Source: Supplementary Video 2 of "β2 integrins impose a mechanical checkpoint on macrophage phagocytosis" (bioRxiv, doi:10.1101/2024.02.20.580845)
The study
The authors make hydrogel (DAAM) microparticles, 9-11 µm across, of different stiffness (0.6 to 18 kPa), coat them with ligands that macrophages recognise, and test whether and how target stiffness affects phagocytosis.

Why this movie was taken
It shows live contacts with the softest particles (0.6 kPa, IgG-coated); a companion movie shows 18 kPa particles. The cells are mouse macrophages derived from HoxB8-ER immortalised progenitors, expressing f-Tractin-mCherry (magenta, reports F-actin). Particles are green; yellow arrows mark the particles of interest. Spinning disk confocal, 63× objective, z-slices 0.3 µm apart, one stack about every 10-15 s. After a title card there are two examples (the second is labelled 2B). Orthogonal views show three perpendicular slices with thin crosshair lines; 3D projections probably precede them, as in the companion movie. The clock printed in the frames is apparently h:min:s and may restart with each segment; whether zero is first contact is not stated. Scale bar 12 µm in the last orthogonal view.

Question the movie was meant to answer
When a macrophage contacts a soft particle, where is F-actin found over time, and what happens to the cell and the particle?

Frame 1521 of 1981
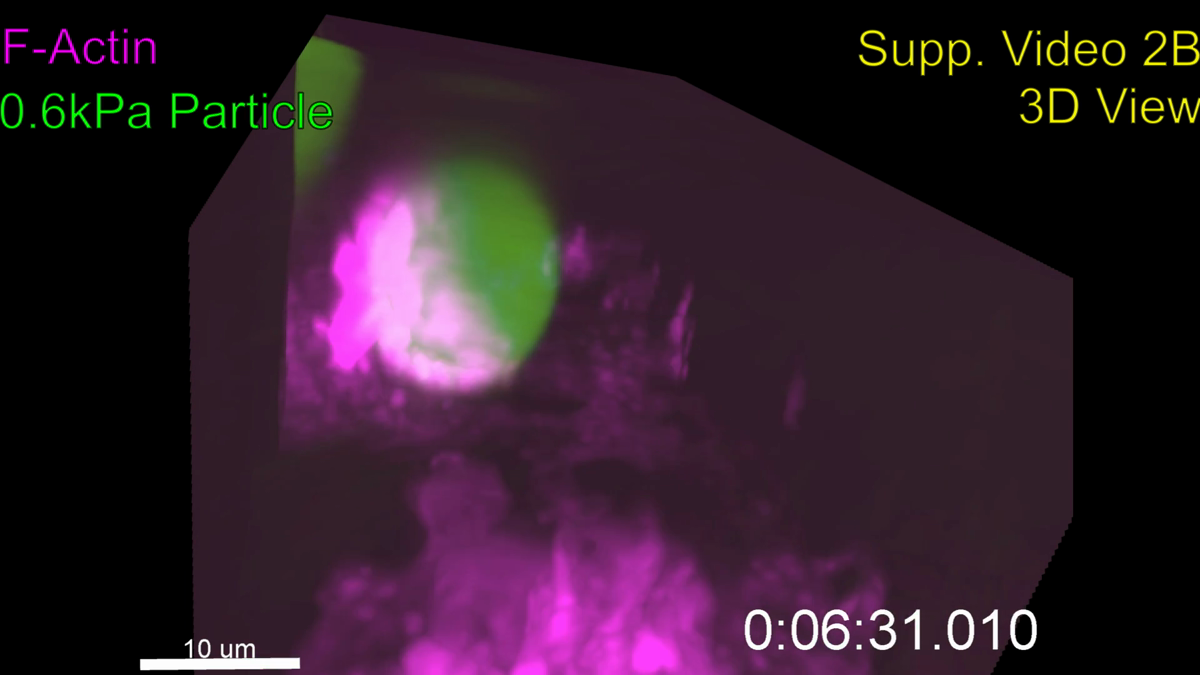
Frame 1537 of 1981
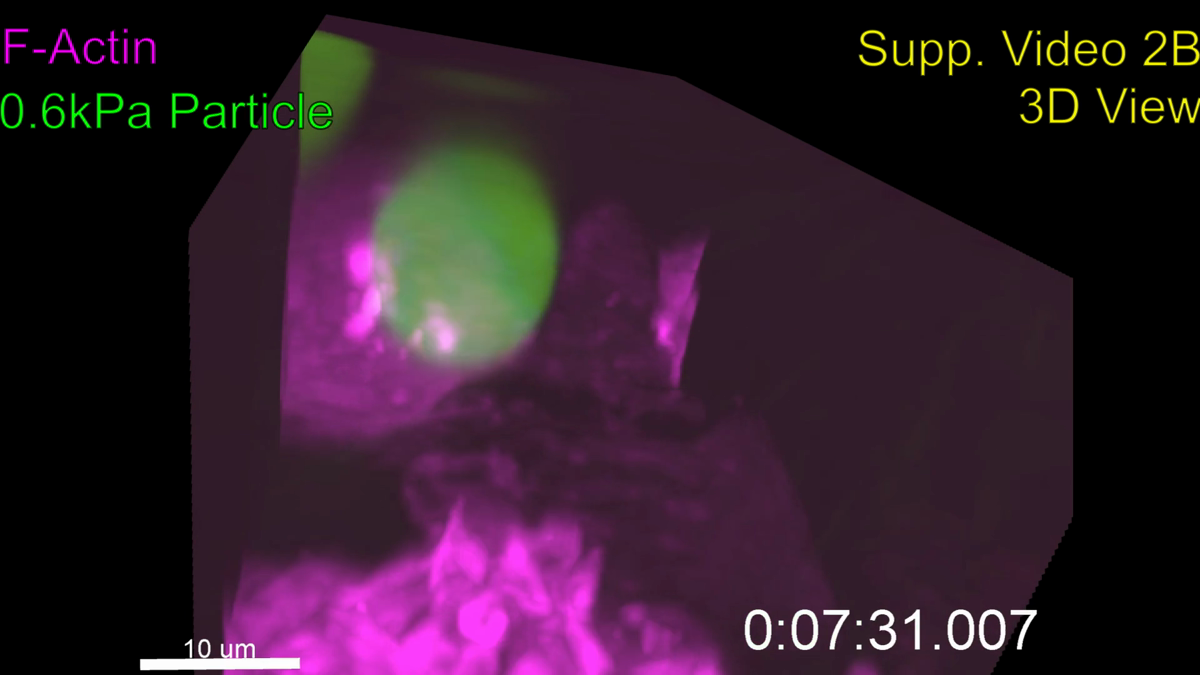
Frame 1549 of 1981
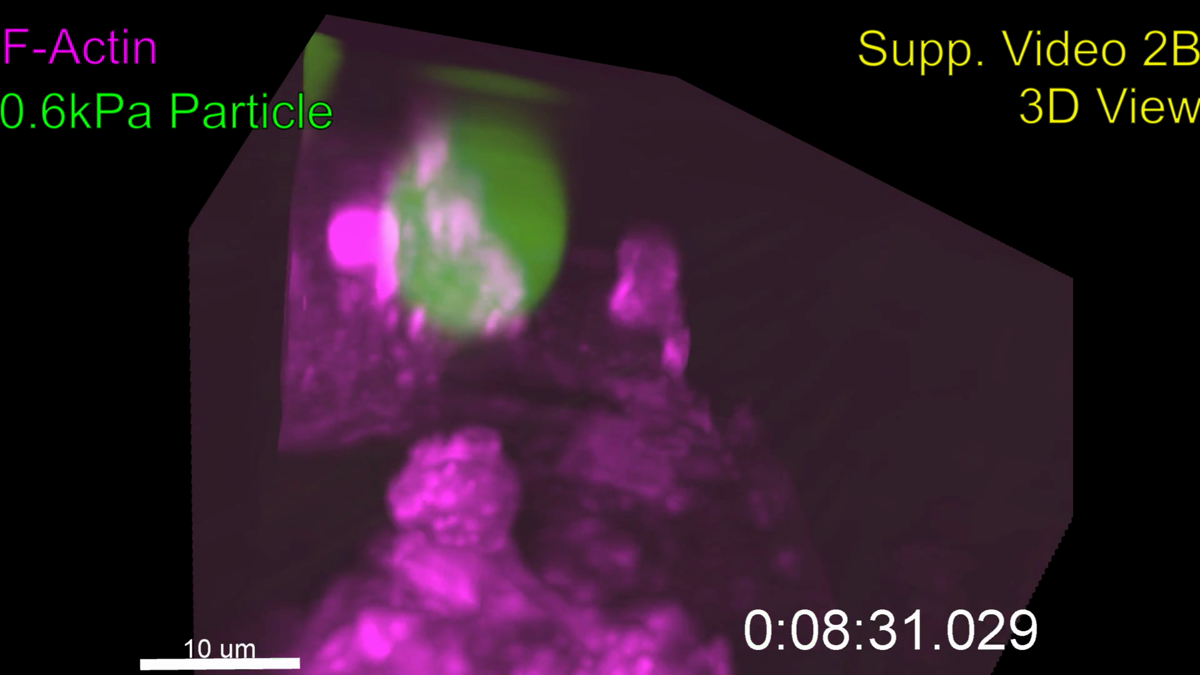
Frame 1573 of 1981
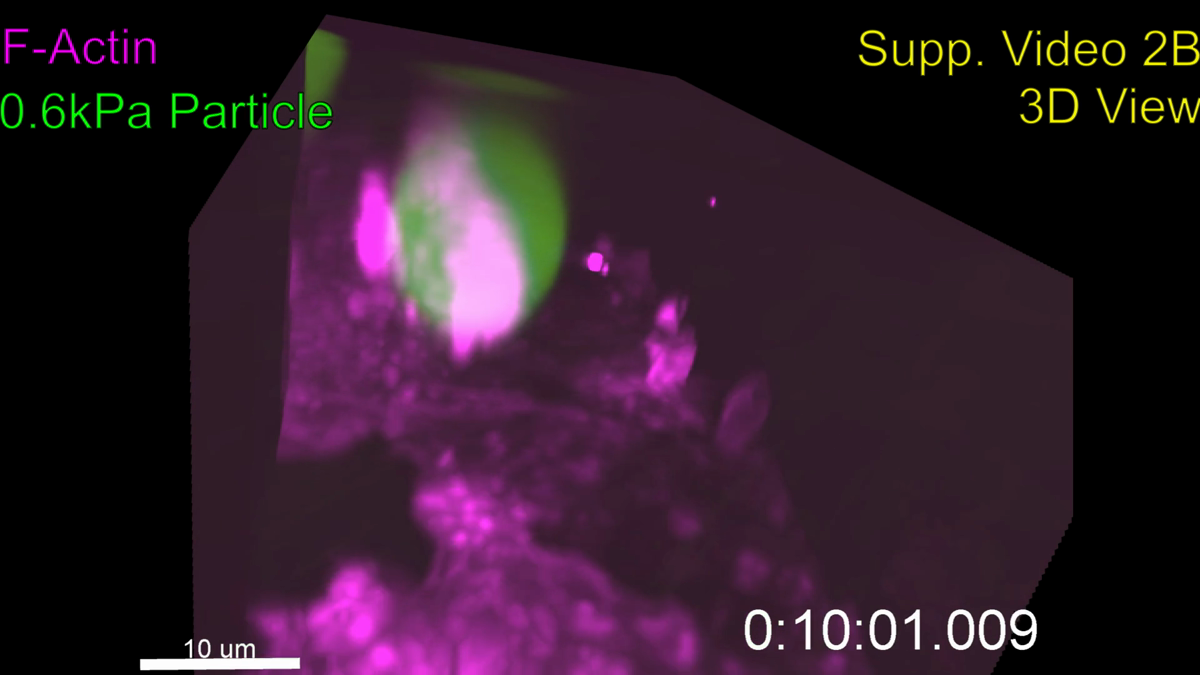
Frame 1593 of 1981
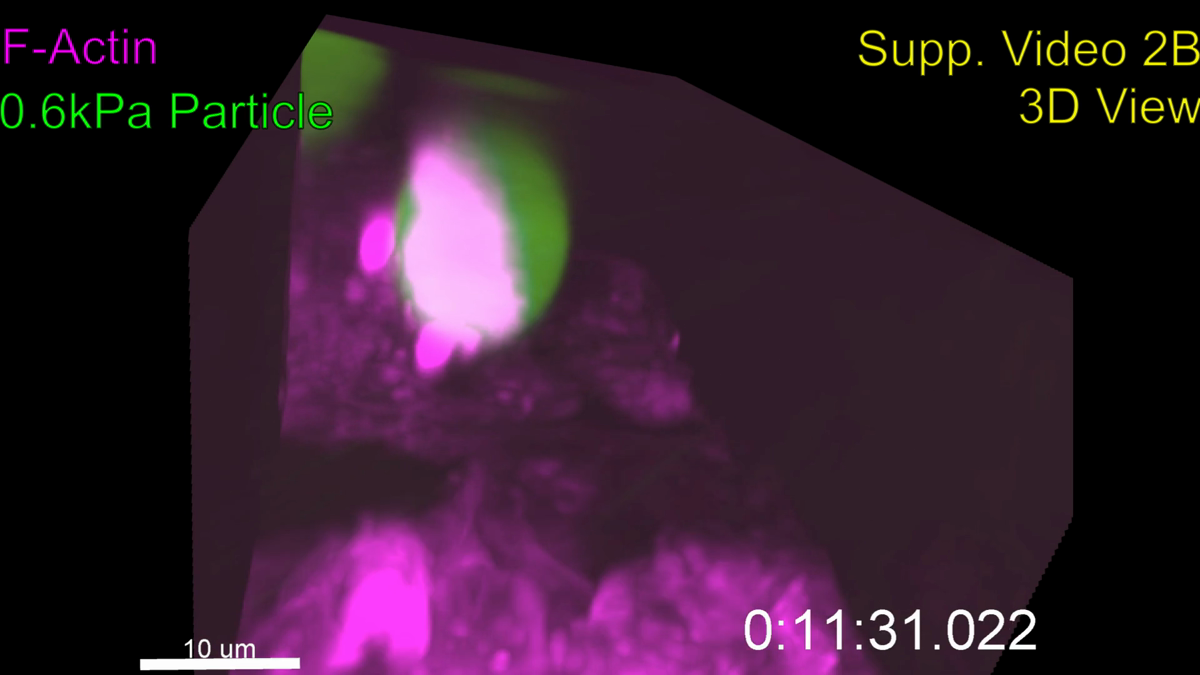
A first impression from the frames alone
Substrate puncta fade and large ruffles erupt around the time of the cup collapse, suggesting a shared trigger. Seen in frames: puncta in the sheet beside the particle give way to a smooth sheet at 7:31 and begin to return by 8:31. The cell body rises into broad, bright folds from 6:46, and the notes place puncta fading from about 6:30, before the cup goes. Established knowledge: podosomes and phagocytic cups share Arp2/3, WASP and myosin machinery, and calcium or PIP3 changes can dissolve podosomes. Inference: a cell-wide signal may dismantle adhesive and phagocytic actin while promoting dorsal ruffling. Because ruffling begins first, actin freed from the cup cannot have started it. The later thinning near 15:31 spares the puncta, so the cell may have two kinds of cup loss, one broad and one local.

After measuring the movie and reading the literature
Actin cup vanishes as nearby cell sheet smooths
In one immune cell stuck on a soft bead, the actin cup gripping the bead vanished within 15-30 seconds and later rebuilt, and the cell sheet beside it looked smoother for about the same minute; the dramatic ruffling at that time is not linked to this and probably belongs to a neighbouring cell.

The shared-trigger idea needs ruffles and cup in one cell, ruffling time-locked to cup loss, a signal reporter and more events. The first leans against, the second came out against, and the others cannot be run. What remains is one event in one cell.

That event is real. The bright cup area falls from 16,560 to 2,615 to 997 px in two frames after 7:16 and rebuilds within minutes; the orthogonal slice agrees. Background is constant and the ruffles stay bright, excluding exposure and bleaching.

The sheet beside the cup looks smoother at 7:31-8:01. Relative texture is 0.051-0.062, the segment's lowest, against a median of 0.107. One punctum stays sharp and the substrate line holds. The fading accompanies the cup loss and does not start at 6:30. But the evidence is thin: region and window were chosen after the fact, brightness begins rising before the cup is lost, equally low absolute texture recurs with the cup present, spot counts are uninformative, and cup and texture are uncorrelated overall. The right-hand sheet does not fade.

Ruffles begin first, at 6:31, but one of the three largest bursts coincides with an abrupt collapse; the two larger ones do not, and no lead-lag relation appears. During the event the ruffling mass joins the cup-side sheet only by a dim bridge, and Video 3 has a separate bright ruffling neighbour in the same arrangement. I infer a neighbouring cell at 75%; contact early and late keeps this open.

Other movies give weak help. In Video 3 the sheet smooths as the cup clears at closure, but late, mostly through brightening, with recovery while the cup stays absent and a slight drift in the neighbour. Video 2A keeps its cup and shows no dip at coarse sampling. Established biology links cups and podosomes through shared actin regulators. I put a joint actin change at 50% and thickening under a particle that lifts about 2.7 um at 40% for the smoothing. Cause and mechanism are untested; calcium or PIP3 is speculation.

The paper does not report the collapse. It cites this video for persistent central protrusions and uses end points. Nearest opened is calcium-mediated actin reset; podosome turnover and cup reversal in mutants are also known. Left as new is one transient whole-cup loss on soft cargo. A test: many stalled cups imaged with vinculin, calcium and a membrane marker separating cells.

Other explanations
1. Thickening: the cell swells or flows under the lifting particle and haze hides the puncta. For: brightness rises before the cup goes, under-particle haze rises 69 to 97, particle lifts, Video 3 smoothing is mostly brightening. Against: absolute texture also falls in 2B; does not explain cup loss. As main cause of the sheet smoothing, 40%.
2. Cell-wide trigger for cup, puncta and ruffles (first reader). For: ruffles start 45-60 s before cup loss. Against: two larger bursts without abrupt collapse, probable separate cell, right sheet unchanged. 10%.
3. Mechanical nudge from the ruffling neighbour. For: its folds rise at 6:31-7:16 and its edge nears the particle cell in side slices. Against: closer overlap at about 13:00 gives no collapse. 15%.
4. Coincidence with ordinary sheet fluctuation. For: one event, small post hoc region, z only -2.8, equally low absolute texture later, no overall correlation. Against: lowest relative contrast falls at the collapse; Video 2A is flat at its coarser sampling. 25%.
5. Focus, exposure or rendering artefact. Against: constant background, stable substrate line, one sharp punctum, two renderings agree on the cup. Under 5% for the cup; somewhat higher for sheet texture, seen in the 3D rendering only.
Rivals can act together, so figures overlap.

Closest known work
Nearest opened: PMC5140269, calcium-mediated actin reset. Same: cortical actin is lost within seconds and restored in under 5 min, protrusions following. Differs: calcium not imaged here, no phagocytic cup in the passages read.
PMC13142426 (opened): Myo1e/f-deficient macrophages on DAAM particles stall, reverse and retry. Differs: mutant cells, premature ring.
PMC9329332 (opened): phagocytic podosomes in frustrated phagocytosis sometimes dissolve and reform in place. Differs: single podosomes, flat target.
PMC4179490 (opened): beta2 integrins needed for dendritic-cell podosomes; TLR or PGE2 stimuli dissolve them (assayed at 30 min). Differs: no cup.
Tertrais et al. 2021 (NOT opened, no PMC copy found; title only): phagocytosis coupled to transient disruption of podosomes in human macrophages. It could already cover the sheet part.
Left as new: one wild-type cell whose stalled cup on a soft particle loses nearly all bright actin in 15-30 s and rebuilds it. The sheet link is tentative.

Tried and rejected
Punctum counts: too few spots, cup glare. Right and lower-right sheets: no fading, or covered by ruffles. Lagged ruffle-cup correlation: no lead. Cup area versus sheet contrast over the segment: no correlation. First substrate-line position contaminated by ruffles, redone nearer the particle. Video 3 dim neighbour as a flat control: it drifted slightly too. Literature searches gave no direct match. Not run: sheet texture in Video 1, Video 2A at full time resolution, sheet texture in orthogonal slices.

